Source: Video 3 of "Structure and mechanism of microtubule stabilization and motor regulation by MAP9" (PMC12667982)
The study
The authors use purified proteins, structural methods and cultured neurons to study how MAP9 binds microtubules and what it does to them and to the motor proteins that walk along them.

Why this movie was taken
It is part of a set of single-molecule assays testing different motors at different MAP9 concentrations. There are no cells. Microtubules are fixed to a glass surface and full-length human kinesin-3 (KIF1A), labelled with the far-red dye LD655, is added with ATP and imaged by TIRF microscopy. Only the motor channel is shown: white spots are labelled KIF1A; the microtubules and MAP9 are not displayed. Three panels, left to right: KIF1A alone, KIF1A + 15 nM MAP9, KIF1A + 500 nM MAP9 (the panel label says 500 nM, the caption says 600 nM; which is right is unclear). Images were taken every 200 ms, 500 frames; the printed clock runs from 00:00 to 01:39 (min:s). Scale bar 10 µm.

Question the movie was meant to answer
Does MAP9 on the microtubules change the binding and movement of KIF1A, and does this depend on MAP9 concentration?

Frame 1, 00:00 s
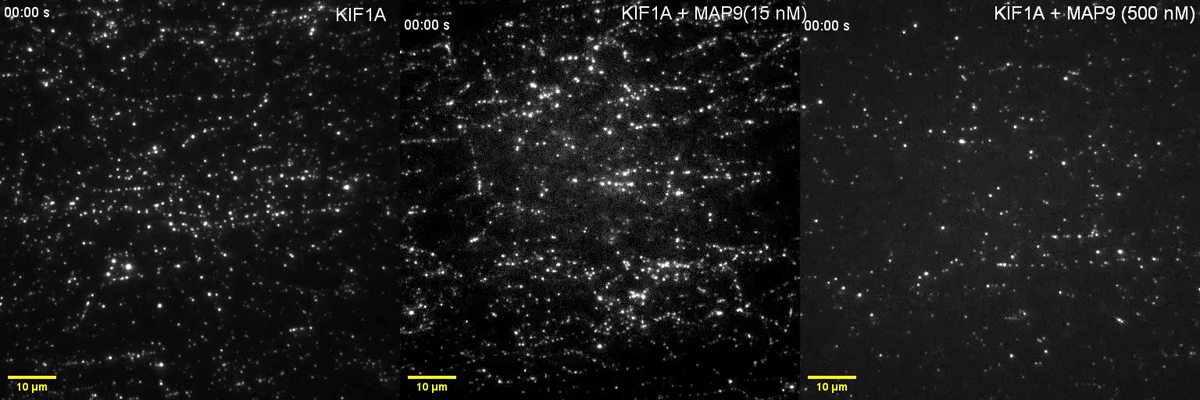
KIF1A is a kinesin-3 that carries vesicle cargo along axons. As a dimer it steps toward the microtubule plus end, hydrolysing ATP in its two heads alternately. In other work its lysine-rich K-loop, by holding it near the acidic tubulin tails, supports very long runs, while reports differ on whether it also speeds landing [PMC9871336]; full-length KIF1A without cargo is largely autoinhibited [PMC2661964], so some idle motors are expected. Here the purified motor meets microtubules fixed to glass, and TIRF picks out the molecules held near the surface, while freely diffusing ones blur into haze. MAP9 binds the same lattice, so it could block KIF1A's landing or path, leave it unaffected, or help recruit it; comparing two doses tests whether the effect depends on how much of the lattice MAP9 covers.

Already KIF1A occupies many microtubules both alone and with 15 nM MAP9, where its spots line up in beaded rows that trace the unseen filaments; the brightest spots probably hold several motors. At the high MAP9 dose, fewer motors are bound, a little under 400 spots against more than 600 in each of the others, and only a few short rows stand out, as expected if a crowded lattice hinders landing. Microtubule density and display contrast may differ between panels, however, and some isolated spots may be motors stuck to glass. A single frame cannot show which motors are walking.

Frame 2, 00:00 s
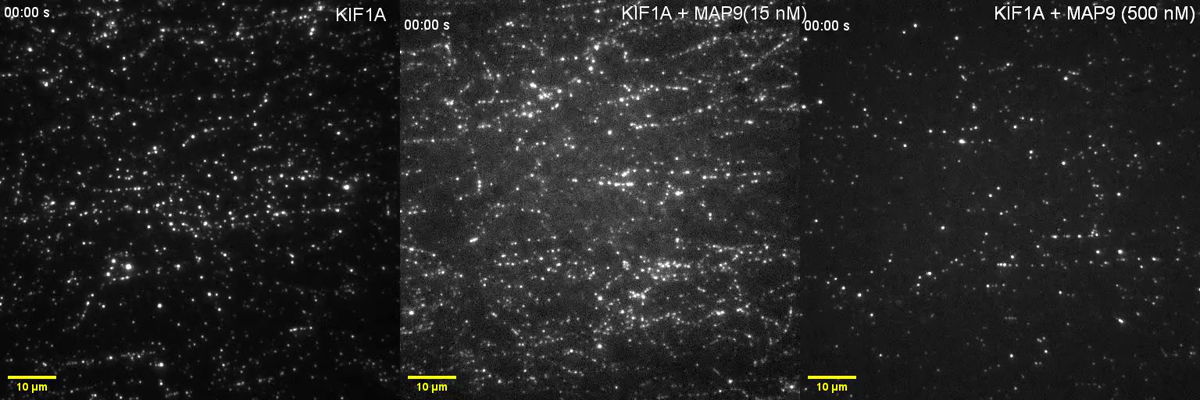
KIF1A stays largely bound where it was, because these frames are only 0.2 s apart: even at 1-2 µm/s, the speed of active kinesin-3 in other assays, a motor could advance just 0.2-0.4 µm. Alone and at high MAP9, about nine motors in ten keep their position, and bound KIF1A remains sparser at the high dose.

With 15 nM MAP9, about three quarters of the spots are found at the same place, while others vanish or appear. Short steps, landing, release and blinking of weak spots could all contribute, and two frames cannot separate them. Dimmer motors now show along more of the hidden microtubules, yet the background of this whole panel roughly triples at once while the bound spots hardly change in brightness. That is a change in how the image is displayed, not recruitment by MAP9. No directed run can yet be followed.

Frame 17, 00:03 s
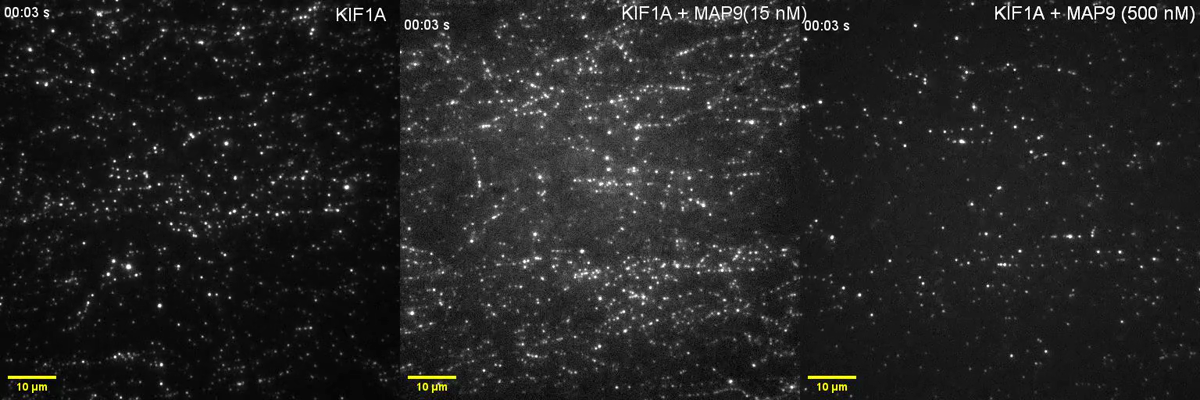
KIF1A is walking on the lattice, both alone and with 15 nM MAP9. Over three seconds about two dozen motors alone and about thirty with 15 nM MAP9 move steadily along their filaments by more than a micron, typically at 0.7-0.9 µm/s; the longest covers 5 µm at about 1.7 µm/s. These speeds overlap those of active KIF1A in other assays, 1.1-1.6 µm/s [PMC9871336], and movement that continues frame after frame in one direction is what ATP-driven stepping predicts. With 15 nM MAP9 the rows keep their courses while the motors in them change: a bright cluster on one upper filament thins out, and the central row gains motors along a stretch that was sparse.

Most bound motors do not walk, however. Many bright ones stay put in every condition, probably paused, autoinhibited or stuck to glass.

At high MAP9, binding remains sparse and only about three motors walk, yet one covers 3.5 µm at about 1.6 µm/s. MAP9 at this dose therefore does not stop every motor that gets on. Low MAP9 clearly leaves the lattice passable.

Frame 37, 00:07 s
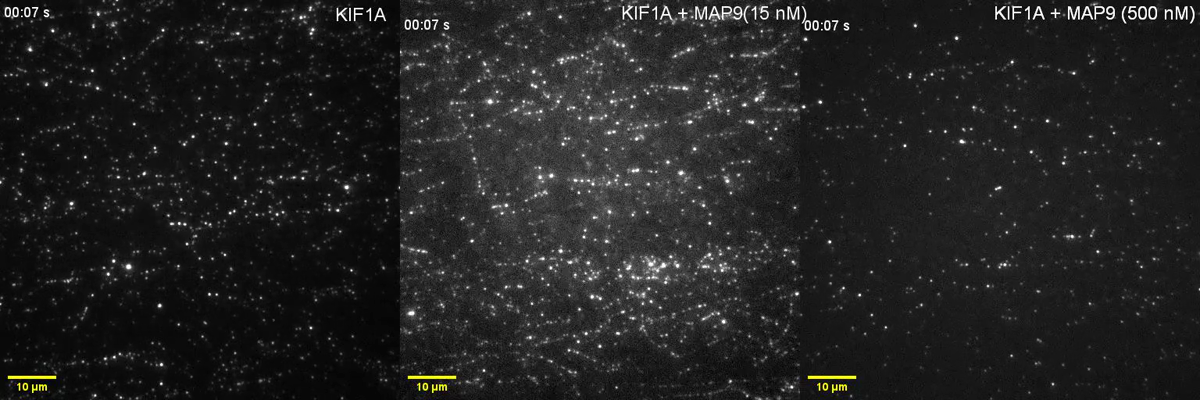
KIF1A traffic keeps flowing with 15 nM MAP9, and motors now concentrate over a lower patch. A clump to one side of it loosens while motors gather at the new site, which is crowded by about 00:05 and stays so to 00:07. The two sites lie more than 10 µm apart, too far for kinesin-3 to walk in the couple of seconds involved, so this is not one group travelling. The new patch is about 6 µm long and several microns across, too broad for one filament, so it probably spans several neighbouring microtubules. Motors arriving from nearby lattice, frequent landing, or pausing where filaments cross could feed it. Elsewhere about forty motors walk, some for 5 µm at 1.3-2 µm/s.

KIF1A alone walks just as often, at about 0.8 µm/s, past bright motors that do not move. At the high MAP9 dose, binding stays sparse and only about four motors walk, one of them 4 µm at 1.4 µm/s, so some lattice remains open. MAP9 itself is unseen, so its part in the crowding remains unproven.

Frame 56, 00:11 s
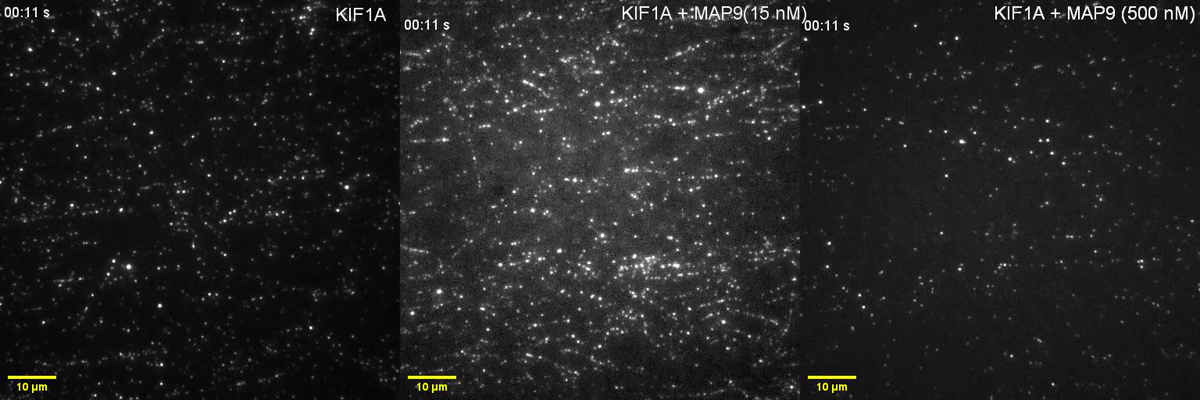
KIF1A keeps walking, landing and leaving with 15 nM MAP9 without building up overall. The evenly spaced motors along the central row thin to a few spots and a small cluster, while an oblique upper row briefly fills around 00:09 and then partly empties. One motor on that oblique row walks 5 µm at about 1.7 µm/s during this time, so the changing occupancy is partly real traffic and not only exchange with solution.

The crowded lower stretch stays crowded while its spots rearrange, which a bundle of filaments carrying motors past paused ones would do. One very bright spot lands on the upper rows at about 00:08 and then stays put, probably a motor aggregate stuck to lattice or glass. A second, equally bright one lands further along only at the end, by 00:11, too late to tell whether it moves.

At high MAP9, bound KIF1A remains sparse. A few bright motors gather along an upper row, and about five walk, one of them nearly 4 µm at 1.3 µm/s, so traffic is limited rather than abolished. KIF1A alone again mixes many walkers with fixed spots.

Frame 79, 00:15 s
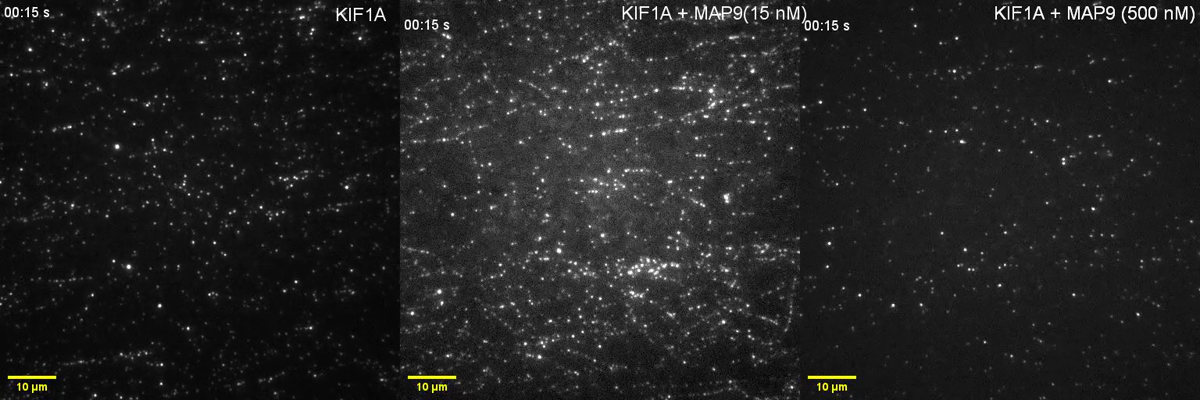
KIF1A at 15 nM MAP9 sends about fifty motors along its tracks in these four seconds, and one of them is very bright. The bright spot that landed at 00:11 moves about 2 µm along its row in roughly three seconds, near 0.75 µm/s, then stops beside a curved cluster of motors. It can be followed through every frame, so this is a run and not an exchange of neighbours; it is probably a group of motors moving together and pausing at a filament crossing or end. Fainter motors on other rows go faster, 5 µm at 1.2-1.6 µm/s. Motors that share a filament travel the same way, so their direction marks its plus end.

Motors also fill a long oblique row between 00:13 and 00:14. A large clump appears at 00:14, vanishes for a moment and shows again about 4 µm away in under a second, across the rows: too fast and off-track for walking, so it is probably a loose aggregate drifting near the surface. The lower crowd persists.

At high MAP9, binding stays sparse, but a motor walks 3.5 µm at 0.8 µm/s. KIF1A alone keeps pace with the 15 nM condition, one motor covering 7 µm at 1.5 µm/s.

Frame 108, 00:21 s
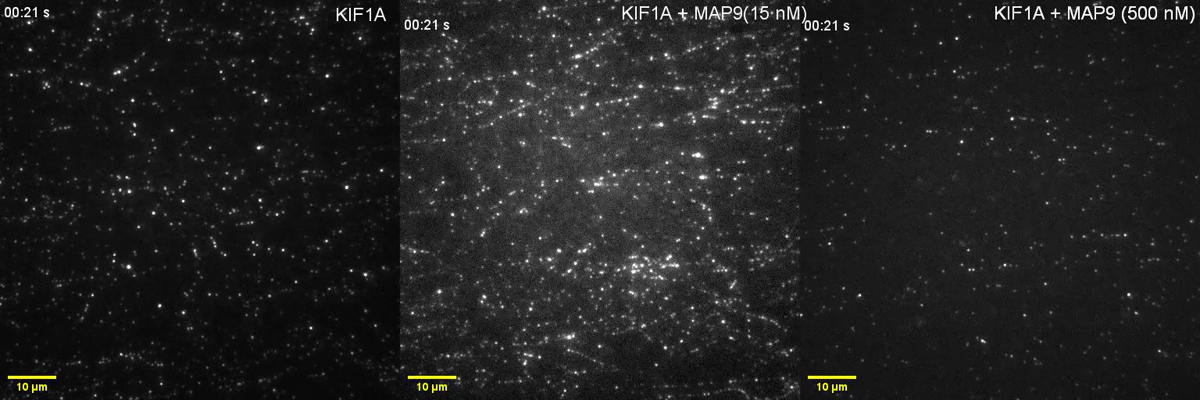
With 15 nM MAP9, KIF1A keeps walking along persistent tracks, while other motors or clusters hold fixed sites. One motor crosses nearly 8 µm of an upper row at about 2 µm/s. A bright cluster at one end of the central row stays put from about 00:16 to 00:19, then fades as motors gather about 4 µm away on a neighbouring row; release and fresh landing probably explain this better than one group walking across. Motors also refill oblique rows, most clearly at 00:20, and the lower crowd persists but looks looser.

The very bright spot that ran earlier remains beside the curved cluster for several more seconds, so it has paused or stuck. Another very bright spot lands on sparser lattice below at about 00:20. The large clump reappears nearly 10 µm from its last site within two seconds, as a loose aggregate would, if it is the same one.

At high MAP9, binding remains sparse, yet about ten motors walk, two of them for 5 µm or more at 1.2-1.3 µm/s. Low numbers therefore do not mean slow motors. KIF1A alone carries many more runs at similar speed.

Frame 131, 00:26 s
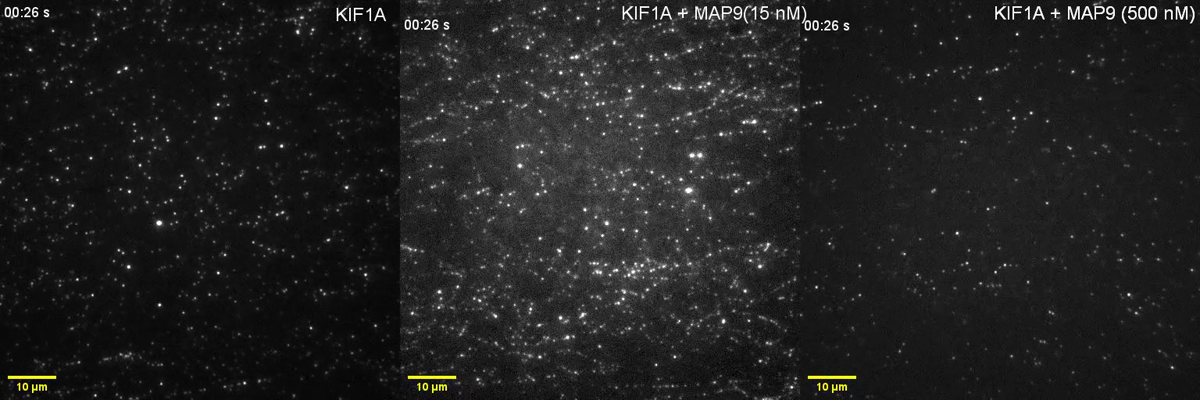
KIF1A keeps walking at 15 nM MAP9, with arrivals about matching departures: local tracks thin, but the number bound across the field hardly changes. The central cluster loosens from about 00:22 and regroups briefly, and by 00:26 only scattered motors remain there, while the short row above it fills and then empties. Through the lower crowd, itself drawn out along its rows, one motor walks more than 7 µm at 1.6 µm/s, so the crowding does not block passage.

The very bright spot that landed at 00:20, more than 10 µm from the one that ran earlier, gains a neighbour at about 00:23. The first keeps creeping along its row, about 1.5 µm in five seconds or 0.3 µm/s, and pulls ahead of its neighbour. A multi-motor aggregate slowed by idle motors would move like this. Another very bright spot lands nearby by 00:25 and stays.

An equally bright spot appears with KIF1A alone at 00:26, so such aggregates do not require MAP9, and walking there is as common as at 15 nM. High MAP9 still shows sparse motors, about three of them walking.

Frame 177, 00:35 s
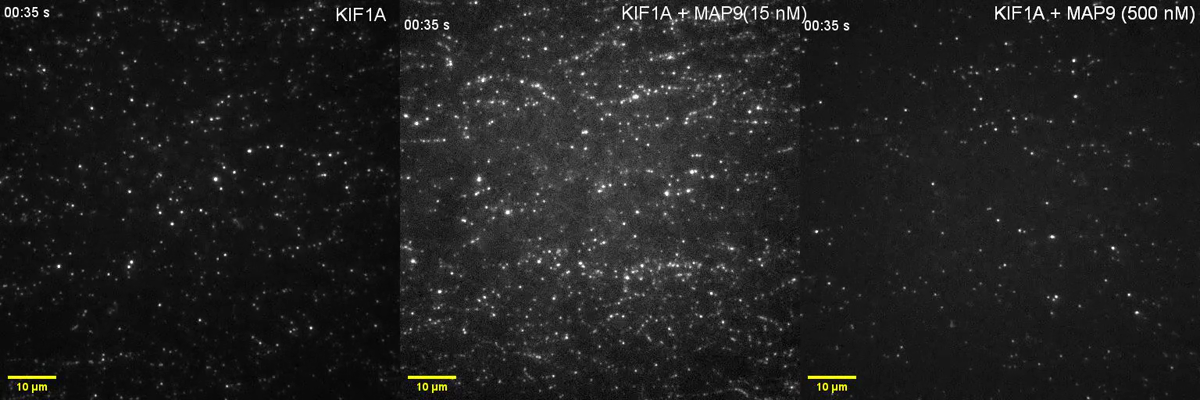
KIF1A keeps recycling on the lattice, and with 15 nM MAP9 the upper tracks fill again. Motors line a curved upper row around 00:30, and by 00:35 they sit closely on several upper tracks; many of them are passing through, one covering 9 µm at 1.2 µm/s. The lower crowd tightens briefly at 00:27, loosens, and then spreads along its rows.

The very bright pair dims by 00:30 to a few faint spots at the same site, as another bright spot appears on a row about 3 µm away. Bleaching, motor loss or separate arrivals could explain this. The bright spot on the next row below also dims in place, favouring stalled or stuck motors over walking.

With KIF1A alone, the very bright spot advances nearly 3 µm within about three seconds and then almost stops, a run that does not need MAP9, and fainter motors run more than 7 µm at about 1 µm/s.

At high MAP9, a few bright motors arrive around 00:33, some briefly, and binding stays sparse. One motor nevertheless walks 7 µm at about 0.8 µm/s, halting twice and passing a stationary spot, as if it meets obstacles and gets by them.

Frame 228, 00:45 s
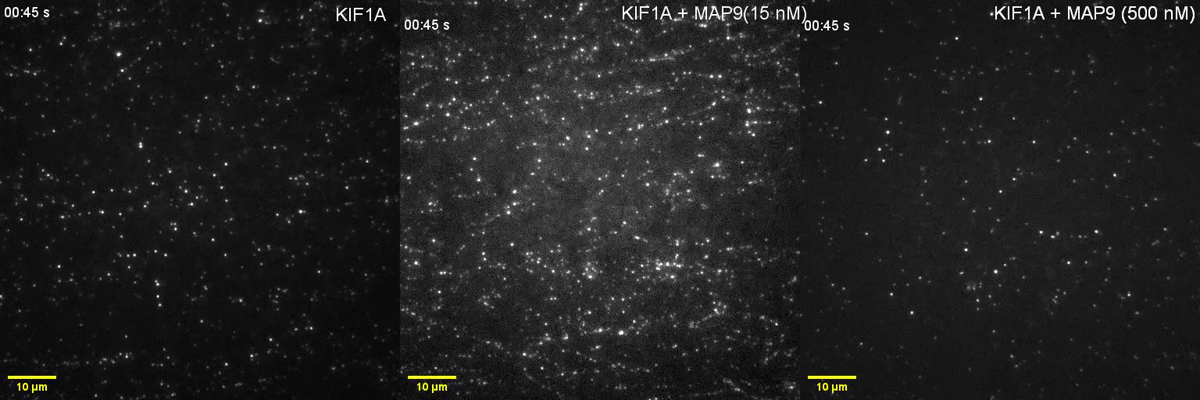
KIF1A keeps cycling on and off the lattice with 15 nM MAP9, and one stretch fills and empties. Between the central rows and the lower crowd, motors gather from about 00:36, line an oblique row by 00:38 and form a bright group at one end by 00:40. That group dims by 00:42, and only a few motors remain by 00:45. Walkers pausing at a filament end or crossing before release would give this sequence, though landing and detachment alone could too. The row also changes its angle between 00:39 and 00:42, so it may be a loosely held filament or two filaments used in turn. The lower crowd persists, tightening by 00:43, and about sixty motors walk elsewhere at a typical 0.9 µm/s.

One site near the left-central rows stays occupied for all ten seconds, long enough for an active kinesin-3 to walk about 10 µm, so it probably holds a stalled or stuck motor, or is repeatedly reoccupied.

KIF1A alone likewise has a bright spot fixed from 00:36 to at least 00:40 among as many walkers, one covering 8 µm, so such stalling does not need MAP9. At high MAP9, binding remains sparse with several motors fixed, but one walks 6.5 µm at 0.9 µm/s.

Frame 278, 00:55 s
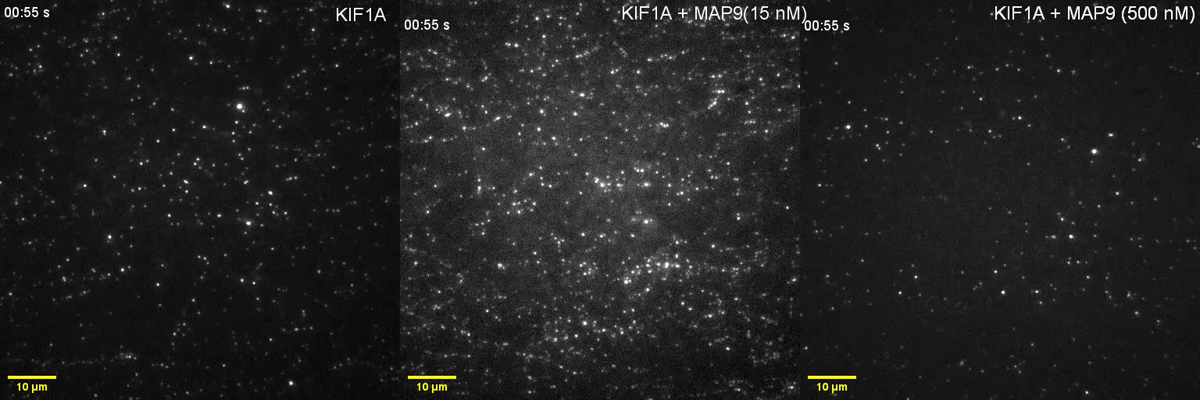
KIF1A with 15 nM MAP9 crowds where filaments meet, while traffic goes on around it. On an oblique upper track about 13 µm long, motors line much of the length from 00:48 to 00:50. By 00:52 its middle has thinned, and by 00:55 motors are packed near one end. The runs show that this is not the track's plus end: one motor walks 5 µm along a neighbouring row into the packed site at 1.2 µm/s, and from 00:52 another leaves it along the oblique track, heading for the far end. Walkers reaching a crossing, pausing and switching or letting go would fit, and separate landings may add to it. A small group near the other end holds still from 00:52, probably stalled.

Motors also use an oblique left-central row, one walking 9 µm along it at 0.9 µm/s, and neighbouring central rows crowd as it clears. The lower crowd tightens and persists.

KIF1A alone gains a very bright aggregate by 00:47 that stays fixed and loses about a third of its light, suggesting bleaching or motor loss. One also arrives at high MAP9 by 00:55, and one motor there walks 5 µm, yet binding remains sparse.

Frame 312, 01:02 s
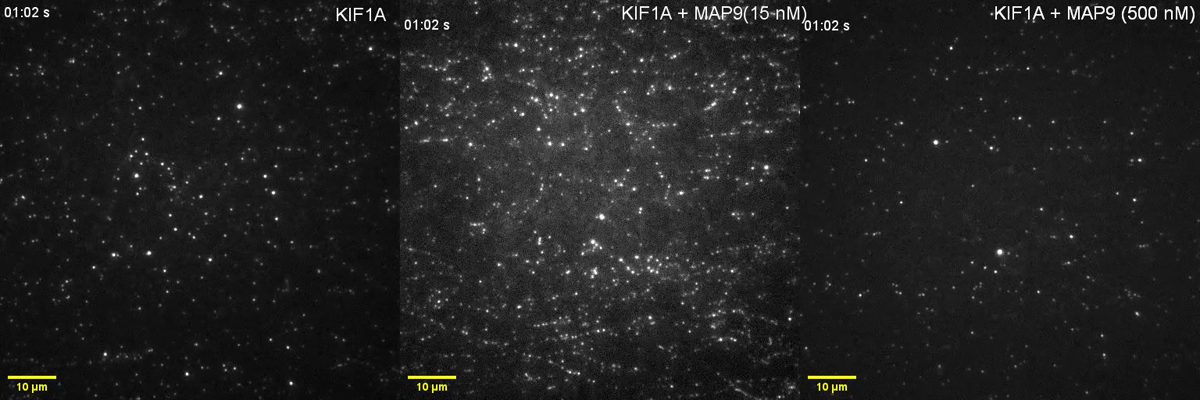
KIF1A at 15 nM MAP9 disperses from the packed crossing instead of building a lasting jam. The crowd holds until 00:56, motors then string out over roughly 9 µm of the oblique track at 00:57, and by 01:02 only a compact group remains near the site. The motor that left the crossing along this track keeps walking away from it until about 00:58, so the crowd clears at least partly by motors moving on.

The central row also thins by 01:01, while motors line a curved row above it. Two very bright clumps appear between 01:00 and 01:01 on sparsely occupied lattice and hold position; the lower one loosens. Their abrupt arrival suggests aggregates landing from solution, not walkers gathering.

With KIF1A alone, the bright aggregate stays fixed throughout, probably stuck, while another motor is partway through a very long run, covering 7 µm at about 1 µm/s here. At high MAP9, the aggregate seen at 00:55 is gone within about a second, and others land at different sites, two by 01:02, one of which is already moving along its row at about 1 µm/s. Ordinary binding remains sparse, so these visits do not signal recovery.

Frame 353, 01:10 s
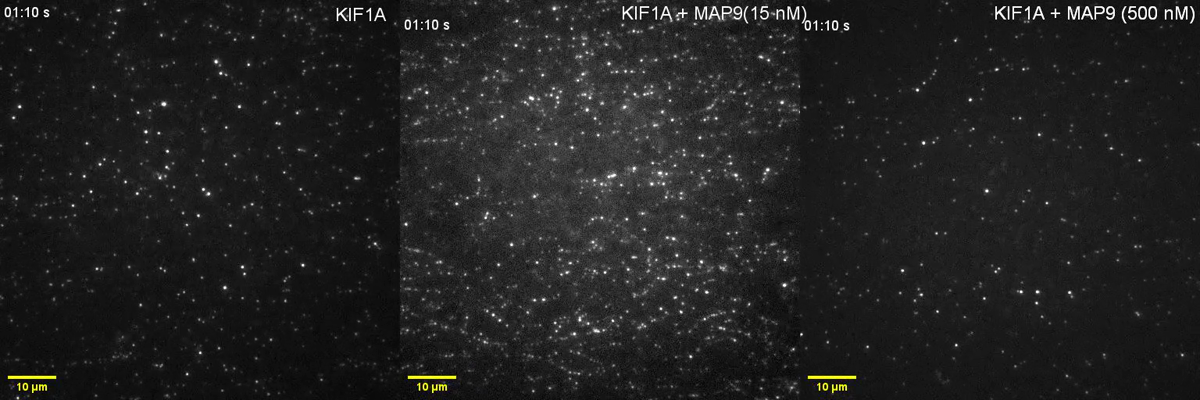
KIF1A at 15 nM MAP9 now lights up whole filaments briefly. By 01:06 motors line a curved left-central track about 14 µm long, bunched near one end, yet only a few remain at 01:07. One motor walks 8 µm along this track at 1.4 µm/s throughout, so the filament itself stays near the glass and landing and release probably fill and clear it. A central oblique track fills just as abruptly by 01:10, within about half a second, and its whole row of spots seems to tilt as it appears; a loosely anchored microtubule swinging into the evanescent field would look like this. A single walking wave could not fill either track, since it would advance only about a micron in that time. A hooked cluster higher up holds from 01:05 to 01:10, probably paused motors, while on a nearby row one motor covers 11 µm at 1.4 µm/s.

At high MAP9, one of the two bright aggregates goes on moving, about 2.5 µm in two to three seconds, then stops and stays where it is; the other is gone by about 01:05. Bound motors can thus walk on the MAP9-rich lattice even though landing stays sparse. KIF1A alone carries one motor 9 µm in eight seconds, past a bright motor fixed since 01:05.

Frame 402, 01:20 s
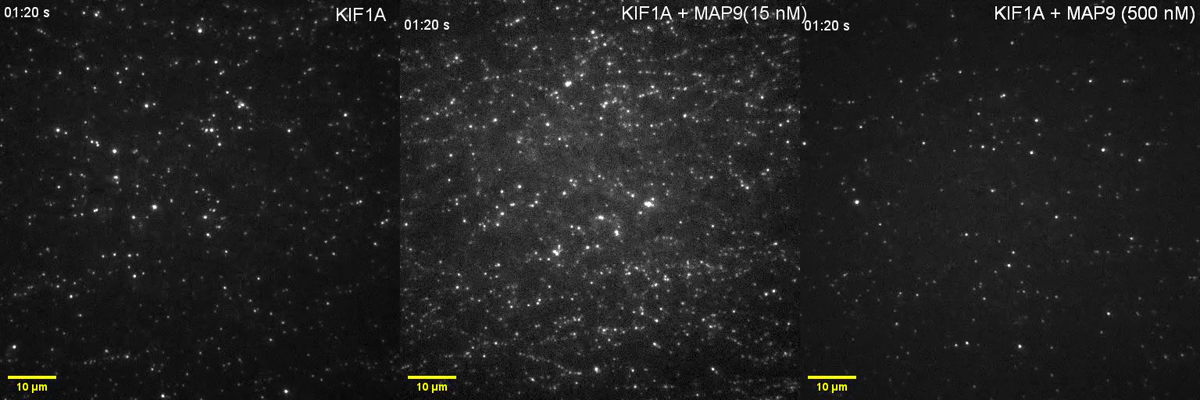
KIF1A at 15 nM MAP9 keeps combining brief gatherings, steady walking and long stalls. The central oblique track that filled by 01:10 is mostly empty by 01:12, so neither build-up nor a lasting jam followed. Below it, motors collect from about 01:15 into a patch 5-6 µm across by 01:17, then disperse within two seconds. That patch is not a single row, so it probably spans neighbouring microtubules, with landing and release more likely than one walking group. Just beneath, a bright spot holds one site from 01:13 to 01:20, probably a stalled motor or stuck aggregate. Two brighter clumps appear by 01:20, likely arriving from solution. Meanwhile one motor walks nearly 10 µm at 1 µm/s near the lower rows.

With KIF1A alone, walking is as common: bright motors advance 3-4 µm between 01:17 and 01:20 at 0.8-1 µm/s.

At high MAP9, the aggregate that ran and stopped stays at that site to 01:20 while it slowly dims, and another bright spot holds still from 01:12 on. About ten motors walk, one for more than 5 µm at 1.1 µm/s. Few landings, some long stays and some free runs suggest that MAP9 mainly limits access, although sticking to glass would also hold motors in place.

